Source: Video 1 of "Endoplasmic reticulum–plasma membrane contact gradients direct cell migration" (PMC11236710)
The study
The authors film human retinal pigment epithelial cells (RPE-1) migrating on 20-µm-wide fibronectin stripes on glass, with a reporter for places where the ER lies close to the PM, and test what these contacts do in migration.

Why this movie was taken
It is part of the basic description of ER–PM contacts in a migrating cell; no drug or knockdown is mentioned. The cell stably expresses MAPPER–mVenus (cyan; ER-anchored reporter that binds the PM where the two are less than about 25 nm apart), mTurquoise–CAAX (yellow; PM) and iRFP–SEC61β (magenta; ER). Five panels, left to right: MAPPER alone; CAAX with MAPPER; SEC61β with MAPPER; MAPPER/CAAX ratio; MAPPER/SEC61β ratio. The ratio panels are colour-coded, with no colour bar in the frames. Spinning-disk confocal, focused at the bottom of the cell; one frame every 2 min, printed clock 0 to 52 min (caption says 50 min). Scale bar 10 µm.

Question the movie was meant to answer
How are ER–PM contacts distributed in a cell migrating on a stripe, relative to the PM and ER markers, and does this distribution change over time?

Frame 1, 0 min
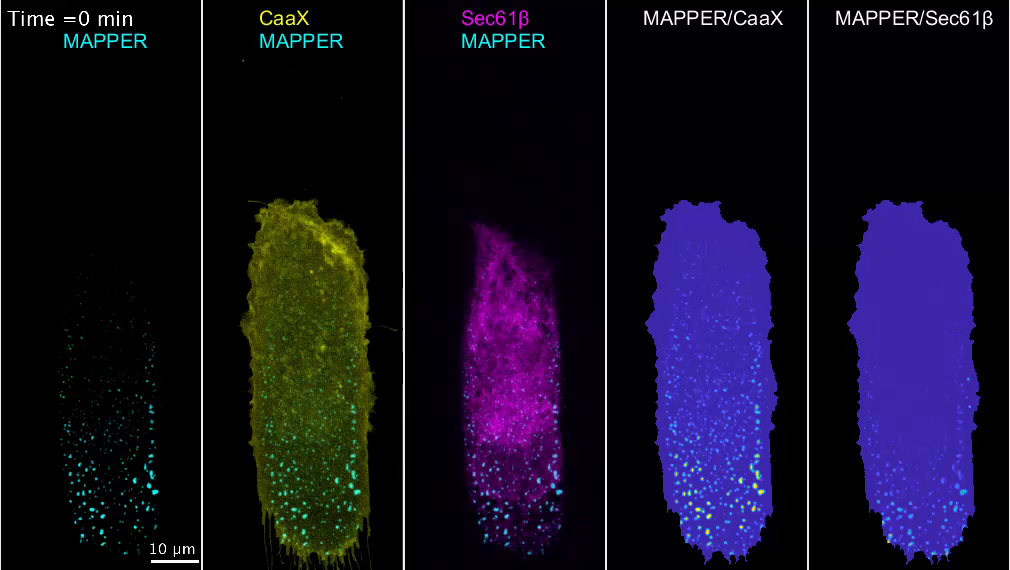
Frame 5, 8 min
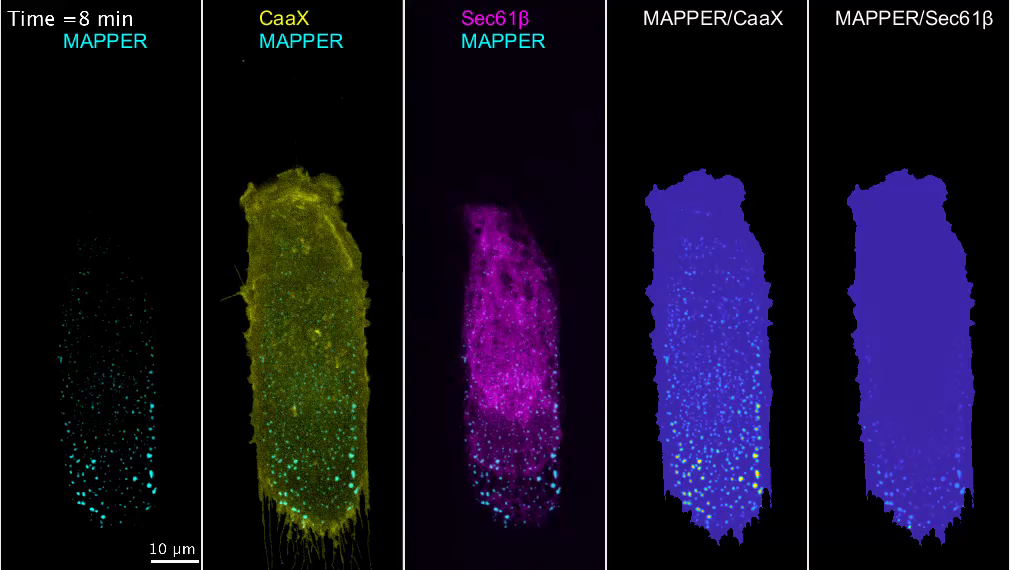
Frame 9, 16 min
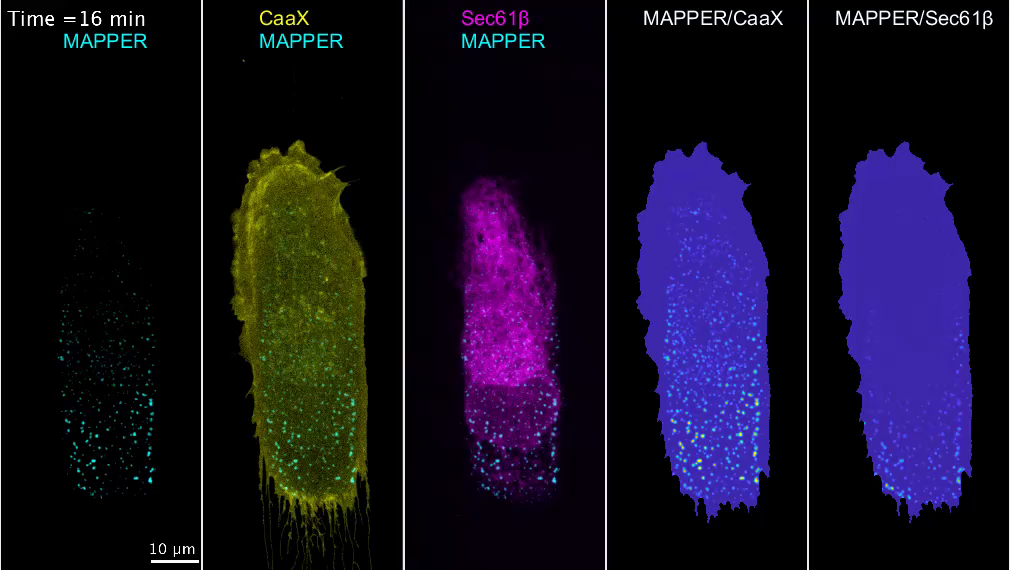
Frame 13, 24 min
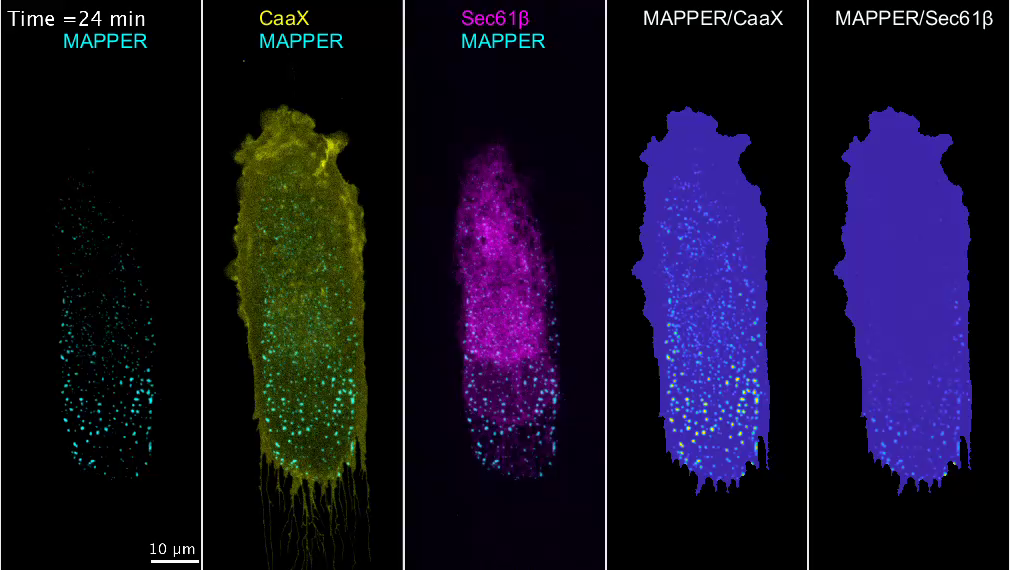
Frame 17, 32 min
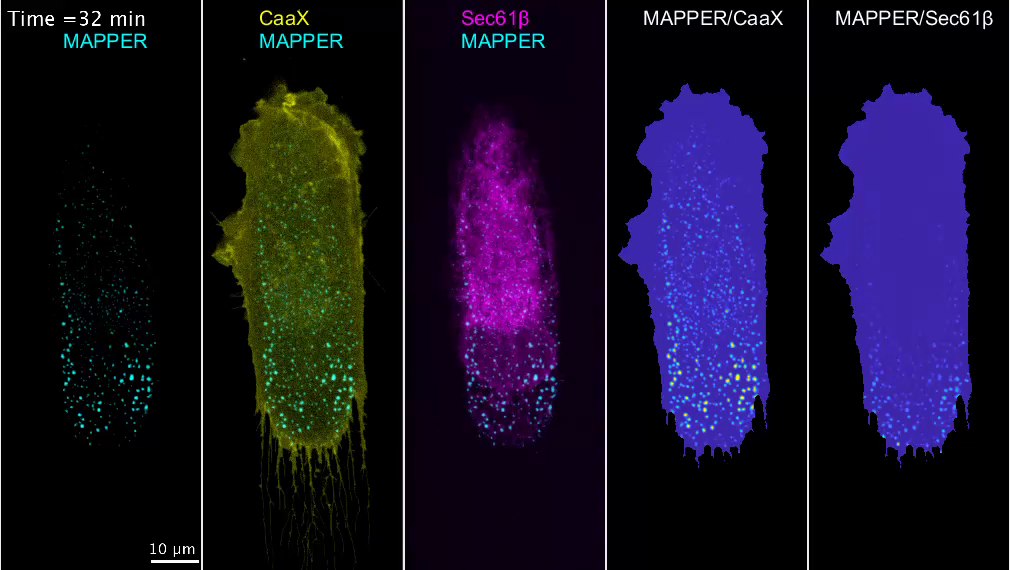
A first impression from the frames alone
Contacts stay put on the stripe and follow a growth-then-shrinkage programme set by their distance from the rear. Seen: many MAPPER puncta hold their place on the substrate while the cell passes over them. They gain CAAX ratio in place, typically peak about 10 µm ahead of the rear edge, then dim before the edge reaches them. A stable rear-high gradient is thus rebuilt from stationary contacts, not by carrying contacts rearward with the cell. Brightening and dimming at the same time in different places argues against bleaching. Inference: contacts read a cell-centred cue such as tension, PM lipid, PM-cortex spacing or nuclear position. Dimming before arrival suggests active disassembly or ER withdrawal, not simple peeling. Established: VAPA-dependent contacts at focal adhesions in Caco-2 cells are substrate-fixed, so immobility alone has precedent; the biphasic, position-dependent life history is the less expected part.

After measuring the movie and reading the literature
Fixed contacts brighten mid-rear, then fade
In one crawling human cell, the spots where the endoplasmic reticulum touches the bottom membrane stay still on the glass, brighten in a narrow band well ahead of the cell's back end, level off, and often fade before the back end reaches them; a second cell shows the brightening but not the fading.

The observation is real in this cell. It crawls at about 0.63 µm/min while its ER–PM contacts stay on the glass, slipping at about 3% of cell speed against the retraction fibres. Contacts are dim far forward, grow between about 22 and 12 µm from the rear, plateau near 10 µm and decline in the last 8 µm. Growth and loss coexist in 24 of 25 frames, and at 16-20 µm young and old contacts grow at similar rates, which rules out bleaching and a pure age clock. Age still matters a little: in other bins the youngest grow faster. The late decline is not focus loss, since sharpness holds. Of 134 contacts, 57% reach half their peak more than 2 µm inside the edge; the rest do so at the edge, where retraction may explain it.

The decline does not generalise on what I could count. In the only independent stripe cell, Video 6 before reversal, contacts do not shrink on average right up to the rear (0 of 1), and the paper's multi-cell mean size and mass rise to the rear end. Video 5 is the same cell and cannot count. 'Active disassembly' is untested; falling SEC61β fits ER withdrawal or a thinner cell.

Position-dependent growth does repeat (1 of 1). What is the landmark? In the main cell growth starts at the front margin of an ER-dim oval that I infer is the nucleus. Peak growth in the two cells disagrees when measured from the rear (18.5 and 26.5 µm, intervals apart) and agrees from the nuclear front (4.0 and 5.5 µm). Against this, growth under the nucleus does not exceed growth beside it once tracks are the unit (p=0.38), growth does not occur under a stalled or reversing nucleus, and relative position is not excluded. So I keep a landmark in two cells, not a cause. The authors' flat perinuclear ER would give the same pattern.

The paper already reports stationary contacts, retrograde flow and threefold faster growth in the back half (Fig. 4a,g-i). Its curves plot the peak and dip (Fig. 1b,c, Fig. 4h, ED Fig. 5g), though the passages read do not discuss the dip and the slope fit stops at the maximum. ED Fig. 7 looks at MTOC orientation, not nuclear margins. Immobile ventral contacts are also known in Caco-2 cells (PMC10917420). The finding as written is therefore mostly the paper's own. The possible nuclear-front register is what is left, and it can be checked in the authors' 25 cells.

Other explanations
1. Bleaching or a pure age clock. For: older contacts lie further back; young ones grow faster in some bins. Against: growth persists at all ages at 16-20 µm; both signs coexist in 24 of 25 frames. 5%.
2. Focus or lifting of the rear membrane. For: single plane, thin rear. Against: equal sharpness, CAAX flat then rising. 10% for most of the dimming; edge retraction may explain the 43% lost in the last 2 µm.
3. Ratio artefact from CAAX. For: CAAX falls about 17% at the growth zone. Against: raw intensity per punctum about doubles. <5%.
4. Flat against curved ER, the authors' mechanism. For: CLIMP63-rich ER surrounds the nucleus at the back, and CLIMP63, RTN4, KIF5B and KTN1 knockdowns change the gradient. Against as a smooth gradient: in the main cell growth switches on within about 2-4 µm. 60%; compatible with the narrower reading.
5. Nucleus pressing ER on the membrane. For: shared register in 2 cells. Against: under-versus-beside test fails by track and no growth under a stalled or reversing nucleus. 20%.
6. Relative position along the cell (0.73 in the main cell). Not excluded.
7. PM lipid, cortex spacing or tension. Not measured.

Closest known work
PMC11236710 (opened, source): nearest. Same stationary contacts, position-dependent growth, plotted peak and dip. Left over: age-by-position separation, a growth band narrower than the back half in one cell, and its possible register with the nuclear front.
PMC10917420 (opened at search terms): ventral MAPPER foci in Caco-2 leader cells barely move, persist >10 min and anchor at focal adhesions through VAPA; studied at the cell front, no growth-and-shrink against position in the passages read.
PMC4785603 (opening of abstract only): ER-PM junctions redistribute in migrating PDAC cells.
PMC7159923 (opening of abstract only): ORP3/IQSec1 at contacts beside adhesions during adhesion disassembly.

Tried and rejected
Video 5 as a replicate: same cell (template 0.944, against 0.615 for a different cell). Nucleus alone as driver: no growth in stalled and reversed phases. Under-versus-beside nucleus: lost at track level. Pre-edge shrinkage in Video 6: not found. Strict age-independence: young contacts grow faster in several bins. Relative position in Video 6: estimate unstable. Fibre registration in Video 6 after reversal was unstable, so frames were left unregistered there. Video 3: centroid segmentation failed. Bleaching and focus loss as main causes: rejected.

